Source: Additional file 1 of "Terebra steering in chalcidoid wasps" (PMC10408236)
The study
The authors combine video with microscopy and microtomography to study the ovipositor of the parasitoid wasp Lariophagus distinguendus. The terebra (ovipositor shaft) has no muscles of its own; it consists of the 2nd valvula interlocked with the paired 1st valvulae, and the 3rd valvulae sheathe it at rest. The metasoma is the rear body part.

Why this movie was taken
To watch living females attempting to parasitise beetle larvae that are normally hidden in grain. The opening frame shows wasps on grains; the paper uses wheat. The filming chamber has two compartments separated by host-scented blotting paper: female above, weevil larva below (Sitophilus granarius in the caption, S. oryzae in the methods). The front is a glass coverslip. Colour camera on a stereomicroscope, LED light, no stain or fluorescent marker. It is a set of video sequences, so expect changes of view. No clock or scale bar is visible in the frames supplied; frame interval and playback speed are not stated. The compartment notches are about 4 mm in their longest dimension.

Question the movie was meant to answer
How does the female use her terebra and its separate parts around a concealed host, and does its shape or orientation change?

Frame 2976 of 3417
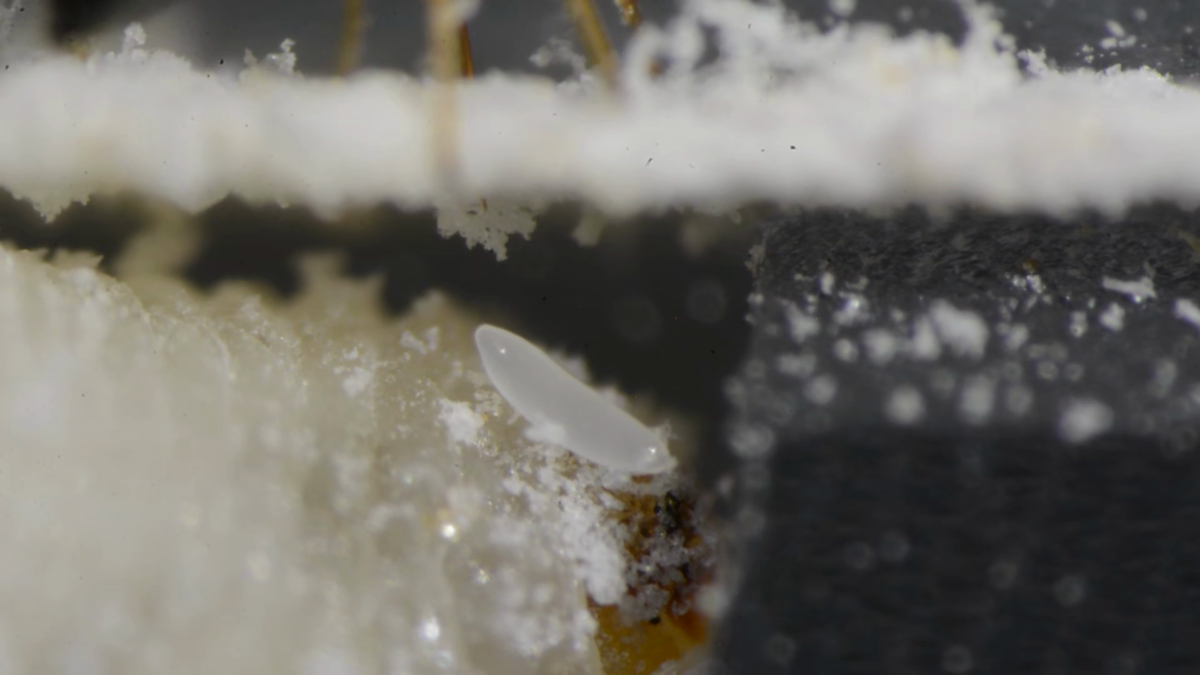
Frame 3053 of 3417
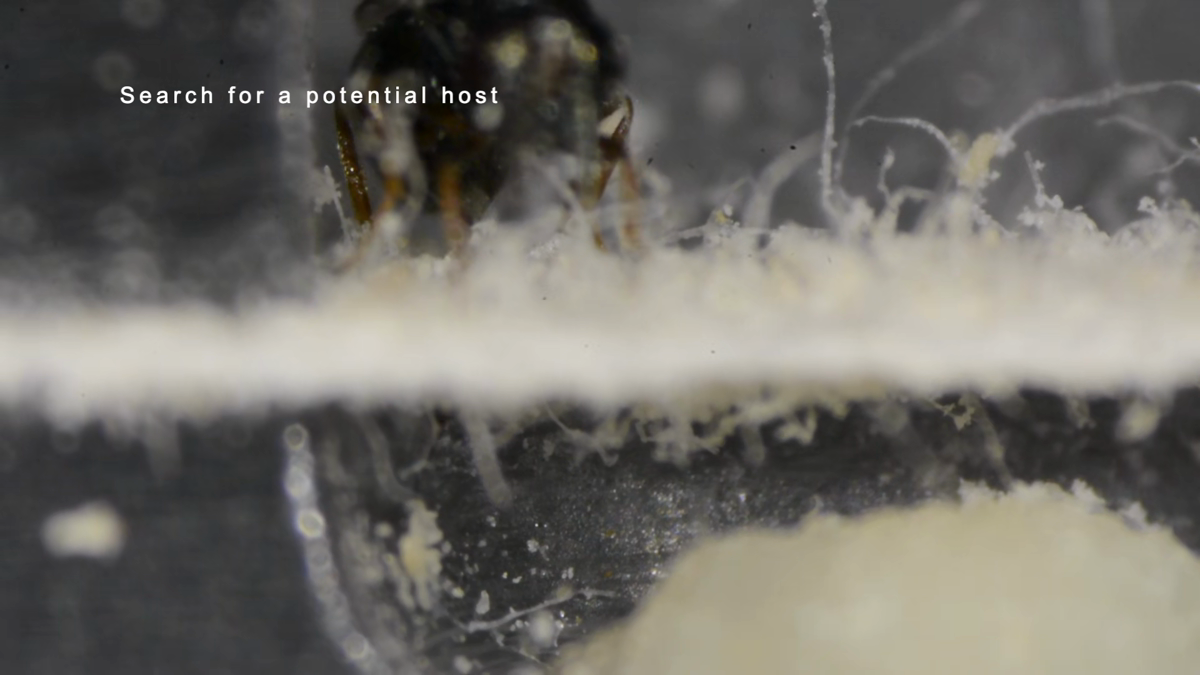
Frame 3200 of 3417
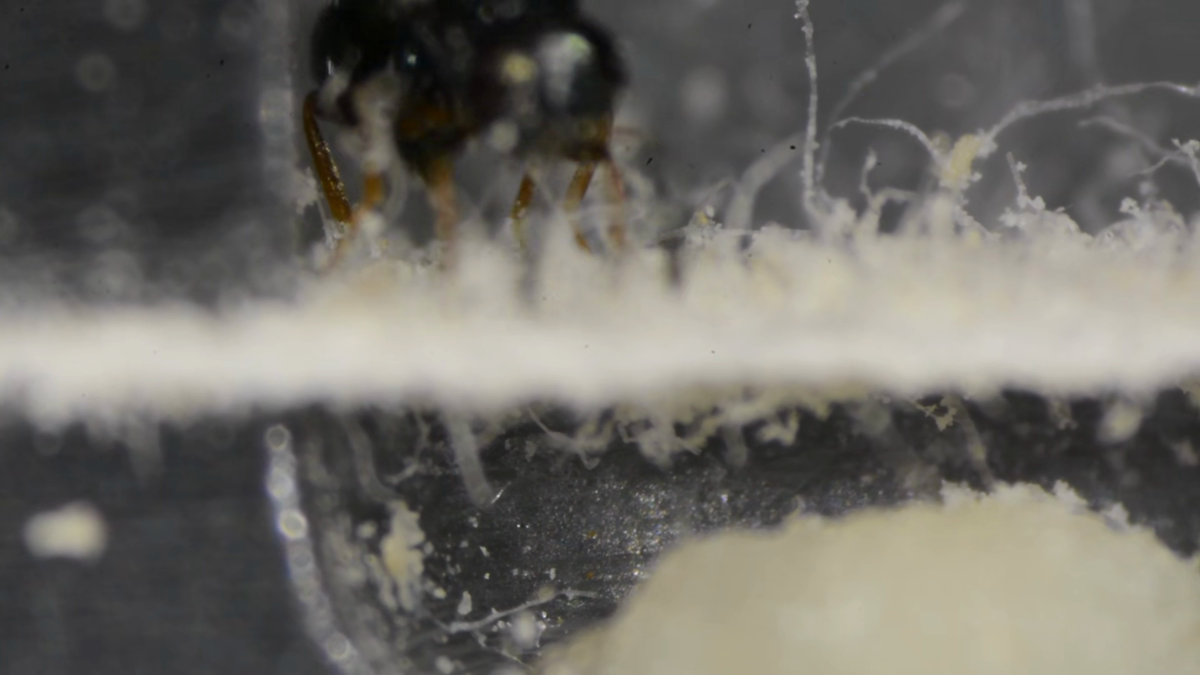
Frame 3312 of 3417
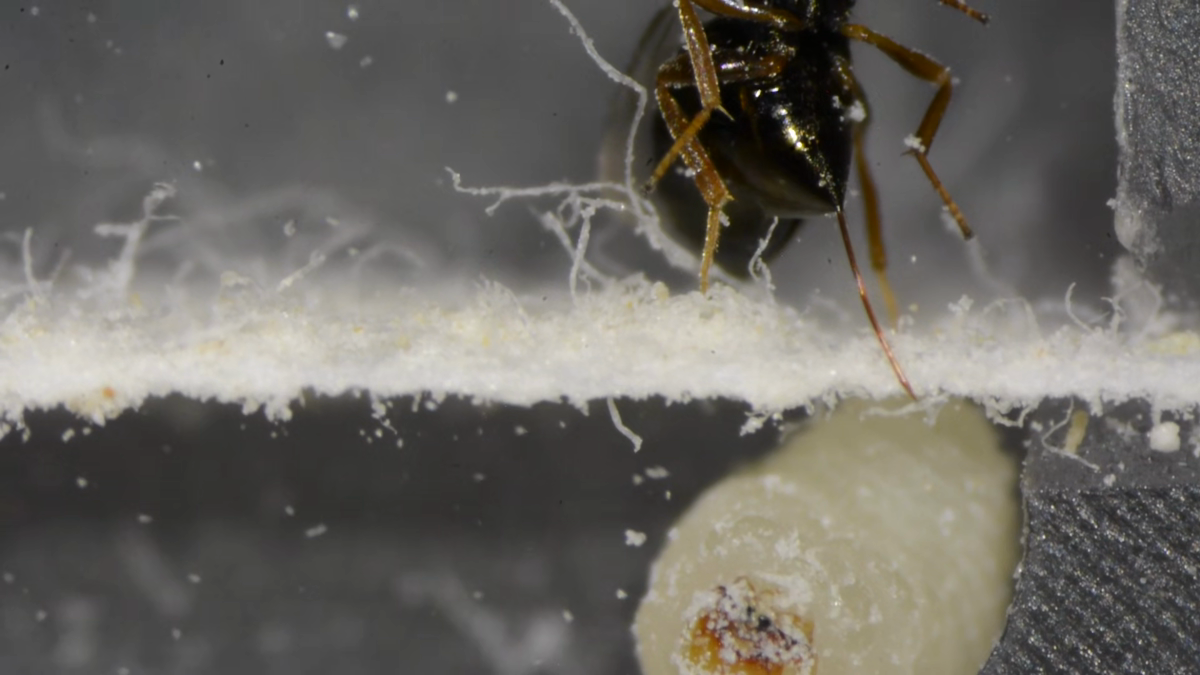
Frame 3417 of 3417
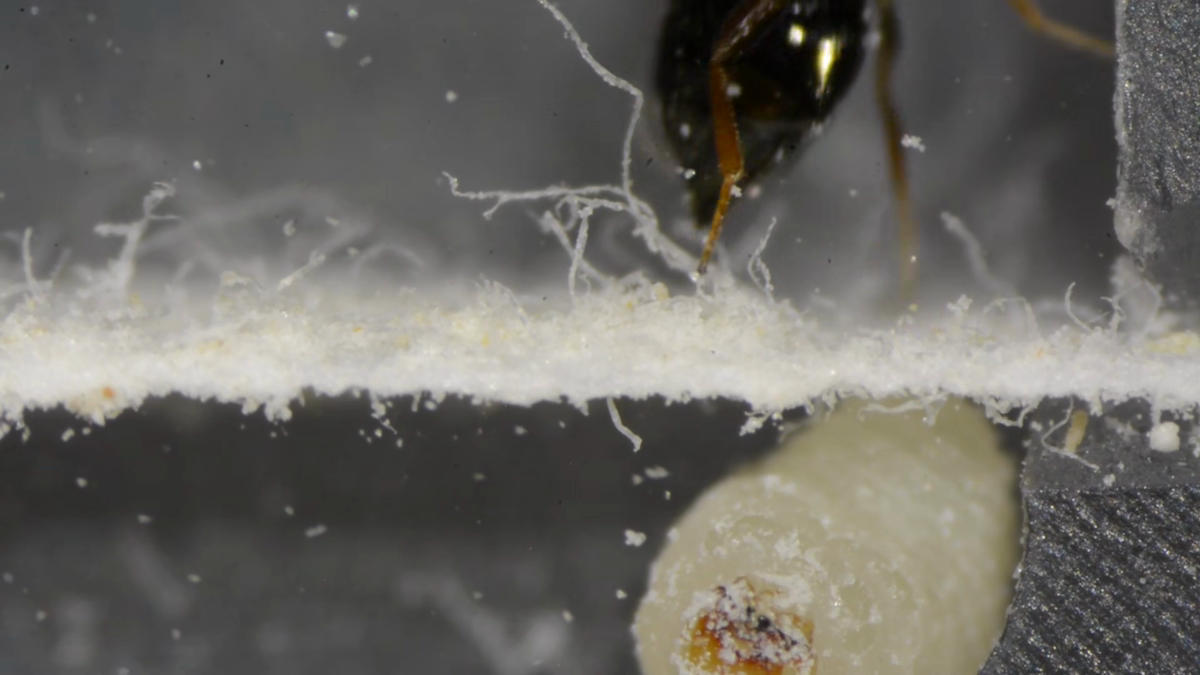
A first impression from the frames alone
Terebra reverses its curvature while metasoma and legs stay nearly still. Seen: the distal shaft curves down, bows toward the chamber wall, then curves down again and reaches further, while the wedge and the planted leg hardly move. Earlier sequences also show opposite bends over a host (391-673, 2538-2689). Known: the shaft has no muscles of its own. Inference: shape is controlled remotely, probably by offsetting the 1st valvulae against the 2nd. Pivoting at the hole cannot reverse a bend. Host or glass pressure and rotation of a pre-curved shaft remain alternatives.

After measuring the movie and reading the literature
Wasp's muscle-free egg-laying shaft bends both ways
One living parasitoid wasp repeatedly flips the bend of the free end of her ovipositor shaft while the part nearer her body changes little, which is real but is the published subject of the paper the movie comes from.

First, what cannot be tested: there is one camera view, no free-hanging shaft and no manipulation of the valvulae. What bends the shaft is therefore inferred, not shown.

What is seen is real. The terebra has no muscles inside it, yet in the last sequence its free end bends one way and then the other over the host. In 6 of 13 traced frames the bend is clear: away from the wall in 3349 and 3373 (-18, -17 degrees), toward it in 3367, 3379, 3385 and 3397 (+36, +11, +20, +18). Shaking the end points never changed these signs (60 of 60 each). The shaft crosses the paper within 4 pixels throughout, so the camera and simple pivoting are not enough. This is one sequence of one female.

The first description needs correcting. The metasoma is not still: its wedge shifts by tens of pixels, and about 14 in the sharpest reversal, although its height does not predict the bend in this small sample. The second downward bow does not reach further; the greatest reach is earlier, with the shaft nearly straight.

Opposite bends also occur in two earlier sequences, one traced (-41 degrees at 2587, +33 at 2611) and one by eye. The paper's other movies are anatomy only.

The best explanation is remote steering by metasomal muscles. The evidence on contact is split: two of four wall-ward bends stop 44 and 62 pixels short of the wall, but the other two, including the largest, end at it. Both away bends have the tip over the larva. Contact probably adds to some bends, and axial rotation of a curved shaft cannot be separated.

Sliding the 1st valvulae against the 2nd, the first reader's suggestion, is not supported as the cause. Long frames, probably with protracted 1st valvulae, are straight or bent, and short frames bend either way; a weak lean toward wall-ward bends in longer frames is not significant (p 0.12). A left-right offset remains invisible.

The source paper, opened, is the nearest known result and reports this behaviour: steering independent of the metasoma, opposite bends in Fig. 2e-l, the split 2nd valvula in Figs 3 and 4, its muscles in Fig. 6 and the mechanism in Fig. 7. It rejects interaction between 1st and 2nd valvulae. Left as new is a curvature trace, and the note that only the free end reverses, which the paper edge may explain.

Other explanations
1) Tip contact. For: tip at the wall in 3337, 3367, 3397, tip over the larva in 3349 and 3373; authors allow some passive deflection on the host. Against: 2 of 4 wall-ward bends stop 44-62 px short; 3337 is at the wall with only +4. About 20% as main cause, likely an amplifier of +36.
2) Axial rotation of a permanently curved shaft. For: glints shift; authors report rotations up to 90 degrees. Against: unequal bends (+36, -18) and near-straight, fairly sharp 3355 and 3391, both weak. About 15% as sole cause; probably contributes.
3) Metasoma displacement or pivoting alone. Cannot make an S-shape at a fixed crossing point; below 5%, though metasoma does move 14 px in the main reversal.
4) Sliding of 1st against 2nd valvulae: rejected by the authors, no significant length effect here; about 10%, left-right offset untested.
5) Drift, splice or focus: excluded for 3307-3415.
Percentages overlap because 1-2 can add to active steering.

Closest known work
PMC10408236 (opened; source): same species, movie and conclusion. Left as new: only a frame-by-frame curvature trace in one female and the note that the proximal part keeps one curvature sign. PMC12376389 (opened, keyword passages): encyrtid Microterys flavus, same split 2nd valvula and muscles, internal bending not visible, steering mainly by metasoma position; credits L. distinguendus steering to the 2023 paper. PMC12374996 (abstract only): wasp-inspired steerable needle with a prebent segment. PMC5604017 and PMC7379267 (braconid steering; review) are not in the open collection, known only as cited.

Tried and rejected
Drift or splice. End-point error as source of the sign flips: rejected for the 6 clear bends, not for 3343, 3355, 3403. My earlier 'at least four' sign changes: reduced to 3 clear ones. Wedge height or base angle as driver: no correlation, low power. Length as driver: not significant. Rotation from length changes: not discriminating at such small bends. Metasoma phase correlation is unreliable where glints change, so the hand-read wedge tip was used. Not possible: depth, contact force, valvula offset, frames between every 6th.

